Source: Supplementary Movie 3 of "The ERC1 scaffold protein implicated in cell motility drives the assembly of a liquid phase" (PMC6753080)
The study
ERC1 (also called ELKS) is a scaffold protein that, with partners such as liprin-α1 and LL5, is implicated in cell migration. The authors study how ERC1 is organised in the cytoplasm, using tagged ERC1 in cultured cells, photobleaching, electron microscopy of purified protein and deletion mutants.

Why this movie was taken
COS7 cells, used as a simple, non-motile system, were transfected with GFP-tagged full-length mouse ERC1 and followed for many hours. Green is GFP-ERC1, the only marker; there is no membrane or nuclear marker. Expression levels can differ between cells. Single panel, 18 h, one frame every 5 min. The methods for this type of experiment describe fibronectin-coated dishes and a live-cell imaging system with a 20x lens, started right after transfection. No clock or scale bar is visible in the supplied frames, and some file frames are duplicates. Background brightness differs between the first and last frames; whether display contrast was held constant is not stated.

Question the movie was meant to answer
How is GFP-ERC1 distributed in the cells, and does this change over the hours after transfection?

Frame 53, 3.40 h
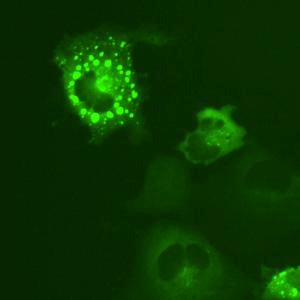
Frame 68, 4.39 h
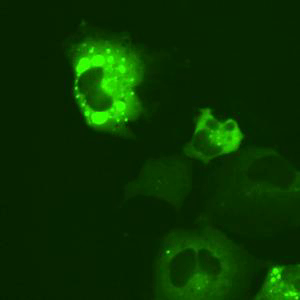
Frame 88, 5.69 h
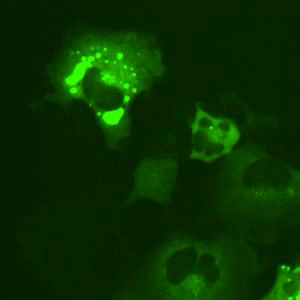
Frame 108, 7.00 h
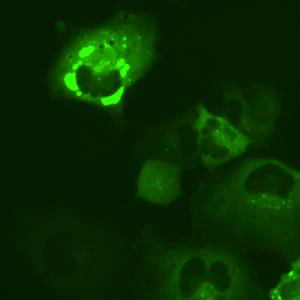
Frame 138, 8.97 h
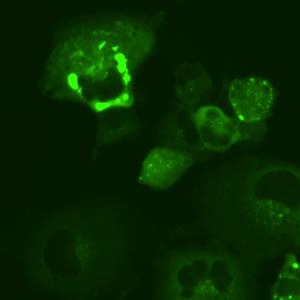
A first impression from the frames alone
The bright cell that fails to coarsen also shows no clear nuclear exclusion of GFP-ERC1. Seen: most other flat expressing cells show a dark nucleus. From about 3 h this cell is almost evenly bright across its whole area, with no nuclear void, and it keeps only small puncta while dimmer cells fill with large bodies. Established: full-length ERC1 is a large cytoplasmic coiled-coil protein, whereas free GFP or small GFP fragments enter nuclei. Inference: this cell may carry truncated or cleaved GFP-ERC1 that lacks self-association regions, which would explain both oddities and the notes' mismatch between brightness and assembly. Alternatives are a thick cell whose cytoplasm hides the nucleus in widefield, autofluorescence of an unhealthy cell, or a leaky nuclear envelope.

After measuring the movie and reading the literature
One rounding, dying cell shows no dark nucleus
One glowing cell in this movie shows no dark nucleus and few large ERC1 droplets, but it is contracting and later blebs and collapses, it does form some droplets, and other cells with clear dark nuclei also stay free of large droplets, so the movie cannot show that it carries a broken version of the protein.

What this movie cannot do comes first: with one marker and no DNA dye, section or second tag, it cannot show where this cell's nucleus is or whether its GFP-ERC1 is intact. The claim that survives concerns one cell, 1 of 9 measured.

That cell shows no nuclear void. Enclosed-void depth was 0.00-0.08 over 14 frames, against 0.46-0.69 in 4 of 4 flat neighbours. Only frame 60 has good power: an artificial 15% void would read 0.17 there and the cell reads 0.08. Once it contracts, even a 30% void nearly vanishes. The compact upper-right cell also fails the test (0.01-0.08, frames 112-136) although faint nuclear shading is visible in it. Radial profiles are not decisive, because they miss the obvious voids of the vacuolated cell.

The rest of the description needs narrowing. The cell is dim at 3-4 h. By frame 132 its mean has risen 4.9-fold, its total only 2.2-fold, and its footprint has more than halved. It does form bodies, 13% of its signal by frame 160 against 36% in the upper-right cell. From frame 163-166 it blebs, then rounds and shrinks, so the end of the stated interval shows collapse.

The two oddities need not share a cause. At least three other cells with clear exclusion (vacuolated, lobed, right-large) grow no large bodies by eye; the vacuolated one is brighter than the target (75th percentile 124 against 95), while dimmer cells condense. These are areal brightness values, not concentrations. Conversely the upper-right cell, poor in void, coarsens. The paper's Fig 1d also shows that the level at condensation varies between cells.

A short GFP fragment would be expected to make the nucleus brighter than the cytoplasm, as GFP, 1-55 and 1-150 do in Fig 3d. No discrete bright nucleus is seen, and the bodies mean that some ERC1 can assemble. Fragment-only is unlikely; a mixture (about 20%) is not excluded. A leaky envelope (about 20%) is known in apoptosis, but the void is already missing about 6.7 h before blebbing. A contracting, failing cell whose cytoplasm hides the nucleus is my best guess (about 45%); the missing void while the cell is still spread counts against it.

The source paper partly covers this: Fig 3d plots nuclear protein in about 4% of full-length cells. It follows no such cell in time. The five other movies opened contain no comparable whole cell. Supp Fig 5 was not opened. One unexplained cell; low interest.

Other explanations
1) Cleaved, truncated or free GFP in part (about 20%). FOR: no void even when spread; in Fig 3d GFP, 1-55 and 1-150 are nuclear in about 100% of cells, with almost no condensates. AGAINST: in Fig 3d they make the nucleus brighter than the cytoplasm, while the target has no discrete bright nucleus (its profile does peak at the centre, which a blurred nuclear signal could also give); it forms bodies, so fragment-only is unlikely. Not needed for weak coarsening: by eye, at least 3 other cells (vacuolated, lobed, right-large) keep clear exclusion (0.27-0.69) and grow no large bodies. The vacuolated cell reaches a 75th percentile of 124 (frame 60) against the target's 95 (frame 130), while upper-middle (24-45) and lower-left (15-21) condense. Caveat: these are areal brightness values, not concentrations.
2) Leaky nuclear envelope in a stressed cell (about 20%). FOR: later blebbing; envelope leakiness in apoptosis is established (PMC7184752). AGAINST: void already missing at frame 60, about 6.7 h before blebbing; no marker.
3) Autofluorescence (about 5%). AGAINST: signal rises with time and the cell has central puncta and bodies like its neighbours. No usable second channel to test it.
4) Other or undetermined, including nucleus out of focus, mitosis, display artefact (about 10%). Mitosis: stays flat and angular for hours and does not divide. Display: other nuclei are dark in the same frames.

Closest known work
Nearest: PMC6753080 (source, opened), Fig 3d: nuclear signal in a few percent of fixed cells given full-length GFP-ERC1, and nuclear, non-condensing N-terminal GFP fragments. Same: protein, cells, nuclear signal in a minority. Left as new: only one live cell followed from spread to collapse, with nuclear content not proven. PMC7184752 (opened, passages): review of nuclear envelope leakiness in apoptosis; general, not ERC1. PMC5034239 (opened, passages): same group, ERC1 in COS7; passages read do not address nuclear ERC1. PMC10476967 (search abstract only, not opened): caspase trimming of nuclear pores lets cytoplasmic proteins accumulate in nuclei. Searches gave no closer case.

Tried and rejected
Darkest-disc ratio: confounded by the falling cell edge. Enclosed-void depth: misses faint open shading in the upper-right cell. Radial profiles: miss the vacuolated cell's voids, so not decisive. Body-fraction measure: unreliable in cells with voids or bright perinuclear cytoplasm (it scores the vacuolated cell 0.37-0.50 and lower-left 0.21 at frame 138), so used only for target versus upper-right; the 'no large bodies' status of other cells is by eye. Tracking at frames 48-54 merged with a neighbour and was dropped. 'elong' profile merged cells and was dropped. The red channel carries no independent marker.

